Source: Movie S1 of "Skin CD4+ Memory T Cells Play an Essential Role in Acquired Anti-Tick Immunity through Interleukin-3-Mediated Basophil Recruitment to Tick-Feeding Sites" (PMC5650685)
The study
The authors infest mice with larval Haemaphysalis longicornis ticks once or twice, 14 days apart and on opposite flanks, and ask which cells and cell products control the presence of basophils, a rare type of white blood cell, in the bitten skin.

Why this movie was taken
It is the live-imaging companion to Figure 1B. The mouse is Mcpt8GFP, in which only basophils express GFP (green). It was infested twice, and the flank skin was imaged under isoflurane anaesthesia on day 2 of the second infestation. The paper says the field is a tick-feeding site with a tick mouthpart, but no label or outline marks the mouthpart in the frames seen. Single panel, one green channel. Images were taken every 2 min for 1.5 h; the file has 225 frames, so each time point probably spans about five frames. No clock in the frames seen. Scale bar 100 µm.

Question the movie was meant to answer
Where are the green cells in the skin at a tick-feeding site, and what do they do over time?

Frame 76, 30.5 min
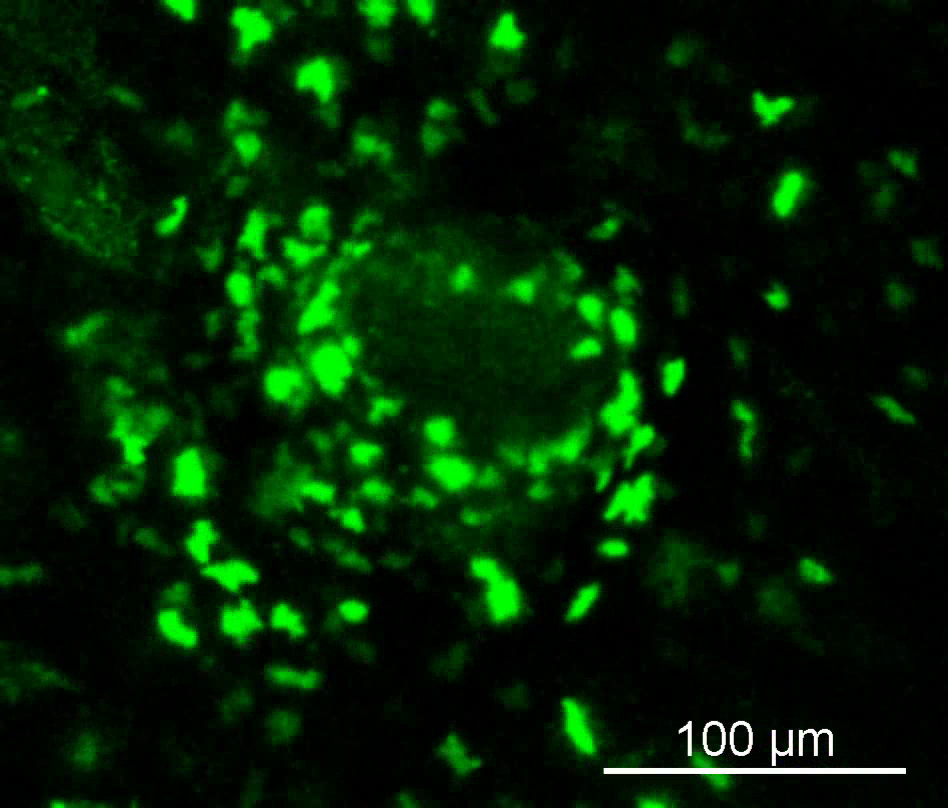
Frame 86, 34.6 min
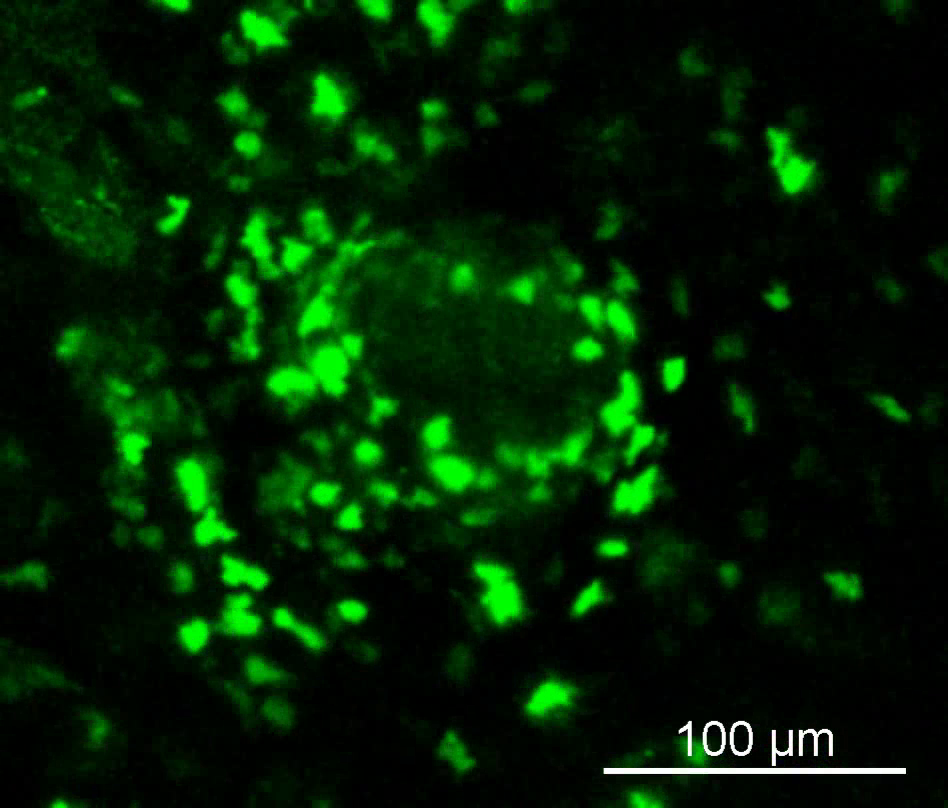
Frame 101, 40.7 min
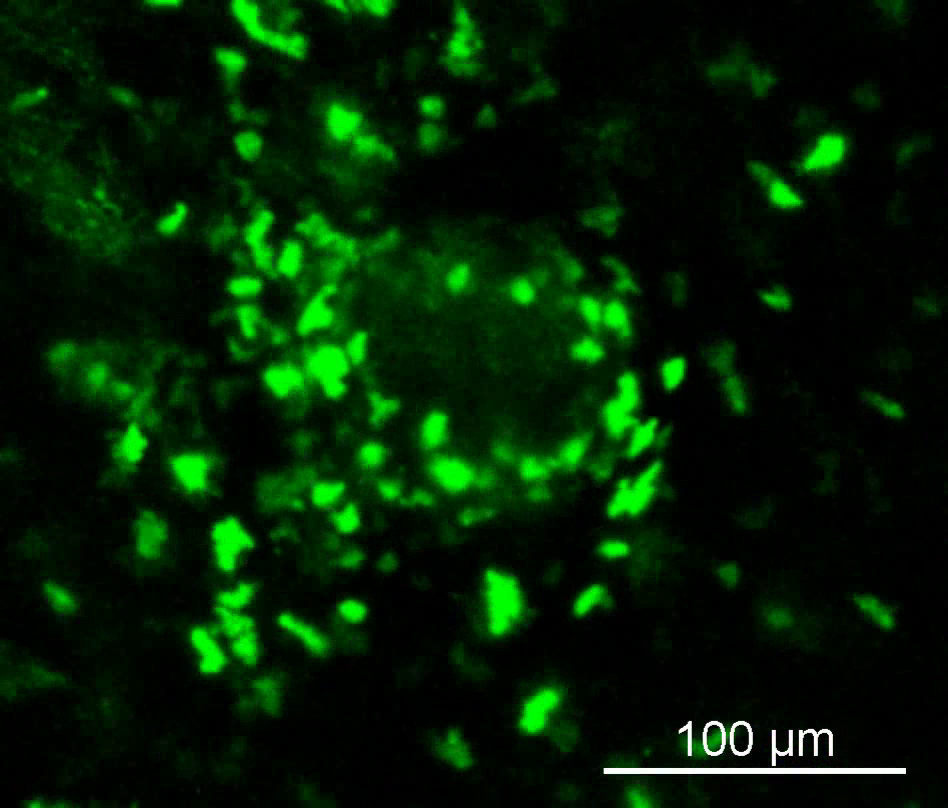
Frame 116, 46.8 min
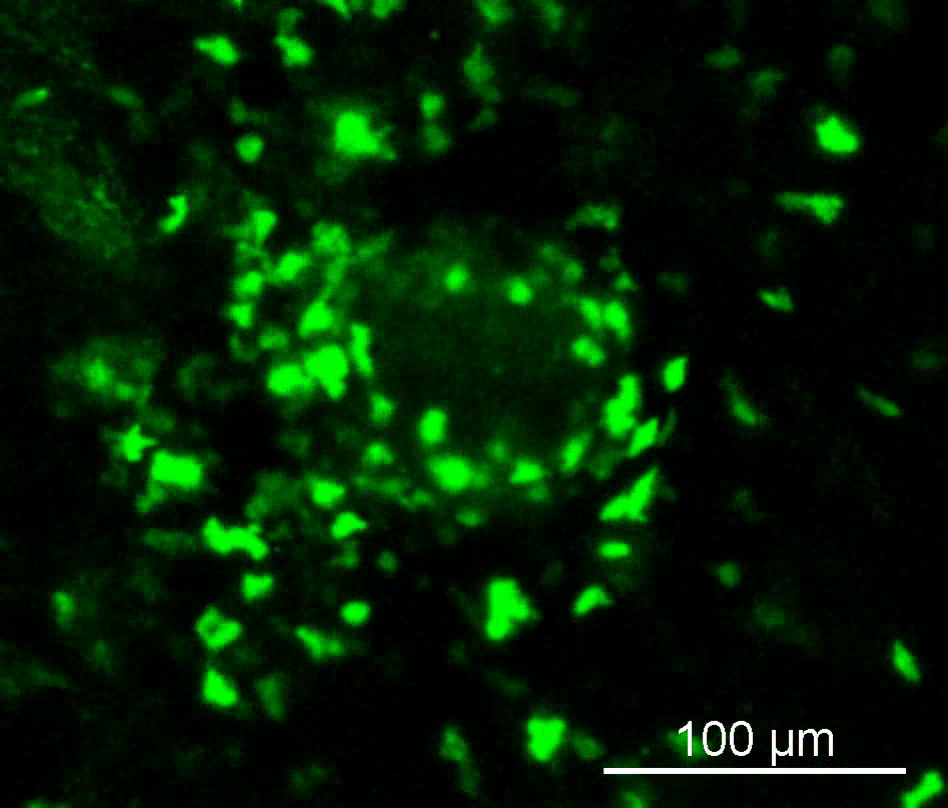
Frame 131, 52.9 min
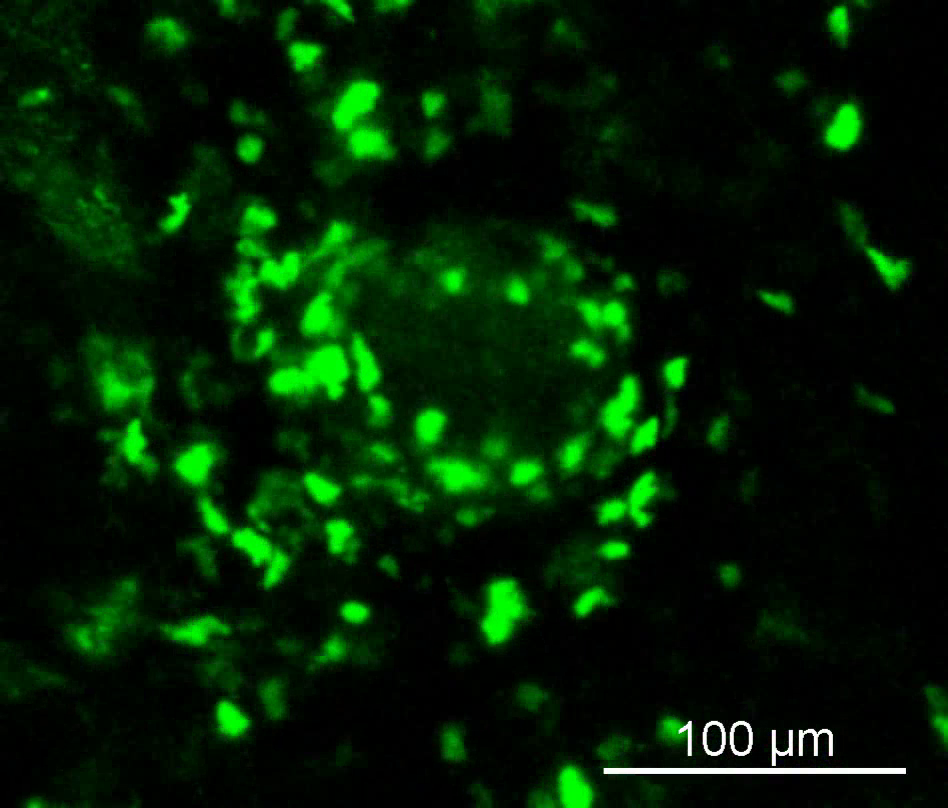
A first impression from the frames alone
Basophils form a transient small ring around a dark or hazy centre, a miniature of the main ring. Seen: a hazy patch sits here from about 30 to 46 min. By about 51 min it reads as a loop with a darker middle. By 59-64 min three or more bright basophils, including an arched one, lie around its edge, giving an outline roughly 30-38 µm across. By about 69 min the loop has broken into a loose file and cluster. The notes describe its members one by one (hazy body, arched cell, cell with a narrow process) but never as one structure. Inference: basophils may briefly encircle an unlabelled target such as a small follicle, a vessel in cross-section, a dying cell or a group of other leukocytes. Chance arrangement and depth overlap are real alternatives. An encounter of about 15 min would be longer than the passing contacts described elsewhere.

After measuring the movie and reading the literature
Small basophil "ring" is probably a chance arrangement
In one spot beside a tick bite, a passing group of basophils stops for about 20 minutes next to two resting basophils and a hazy patch and makes a small loop, but shuffled cell paths give ring-like arrangements of this kind often enough that encirclement of a hidden target is not supported.

What could not be tested comes first. There is one movie, one channel and no z-stack, so neither depth nor any hidden target can be checked. I also failed to build a valid chance test for the small enclosed gap: a simplified redrawing of the real cells shows it in 0 of 45 images, so that test says nothing.

What is seen. Near x 300, y 520 px a loop with a darker middle is present from about 50 to 68 min. A detector finds an enclosed gap in 8 of the 10 images of that period and in none of the other 35. The gap is 6-7.5 µm wide, about one cell; the quoted 30-38 µm is the outer outline. The middle is hazy rather than empty.

How it forms. I checked three bright members by eye. The upper one slides in and rests from about 32 min. The right-hand one is settled by about 28-34 min. Both remain until 88 min. The left-hand bright cell or cells arrive at about 46-50 min and leave at about 68-74 min, which opens the loop, as the first reader said. My earlier statement that one member had been there from the start and that all three stayed was a tracking error. The remaining outline is a dim patch, steady from 18 min onward, and a thin strand.

Is it more than chance? I moved every track by 8-20 µm, 200 times, and asked how often this same spot is ringed as long. With bright cells, shuffles match or beat the real movie in 39, 32 and 86 of 200 for the three measures. With dim cells included the counts are 102, 17 and 13 of 200. None passes 5%, though the last two lean towards more ringing than chance. The whole field is also somewhat more ringed than shuffled fields. I infer that this reflects crowding near the large central structure. Resting cells are common: 36% of 206 long tracks move at 0.24 µm/min or slower.

What is untested. Overlap at different depths is plausible, since the paper's vertical section shows a deep stack of basophils, but it is not shown. The cause of each stop is unknown.

Literature. The source paper describes only the large ring around the mouthpart. The nearest paper opened, from the same group, describes that cluster again.

Verdict. A real but single visual pattern. Two resting cells, a passing visitor and haze explain it best (about 75%). Brief encirclement of a cell-sized object remains possible (about 12%) but is not supported.

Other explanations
(a) Brief gathering around a small unlabelled object (dying cell, other leukocyte, small vessel): about 12%. For: three members stop around the gap in turn, one leaves after about 20 min, the gap is enclosed in 8 of 10 images. Against: two residents stay 20 min after the loop opens, so they are not tied to it; no object is seen; the arrangement is not significantly rarer in shuffles.
(b) Fixed structure such as a follicle: about 5%. For: large static ovals exist in the field. Against: no enclosed gap at this site before 50 or after 68 min; 7 µm is small for a follicle (established knowledge).
(c) One thin, spread or out-of-focus cell drawing the dim inner loop: about 8% as main cause. For: the dim strand and patch close much of the outline, and rendering cells as simple blobs loses the gap, which suggests that thin shapes matter. Against: bright cells bound the other sides.
(d) Frame-repeat or compression artefact: excluded as sole cause; the loop spans about 10 distinct images.

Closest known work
PMC6043789 (passages opened), nearest: same group, reporter and tick model; basophils cluster around the tick mouthpart in the epidermis. Same: basophils surround an object. Differs: the large mouthpart ring, no small transient loop.
PMC9815541 (review, passages opened): immotile and highly motile basophils coexist in allergic skin. Same: resting beside moving cells. Differs: no loops.
PMC11971313 (passages opened): neutrophils cluster at hair follicles in inflamed skin within 3 h. Differs: cell type, target and duration.
Five searches turned up no basophil mini-ring. What is left as new is one unexplained loop of about 20 min, which does not amount to a finding.

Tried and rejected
Wide-annulus sector score: 9 or more of 12 sectors at every time, too permissive. Cut-and-paste image shuffle: 21-24 holes per image against 1.8, caused by cut edges; discarded. Blob-rendered shuffle: fails its positive control (real blobs 0 of 45 images), so uninformative. First point shuffle returned nothing; rerun as a check, then for this site alone as a check. Automatic tracks for two of three members were wrong or incomplete and were corrected by eye. The two full-length hole events at y 738 are scale-bar letters.

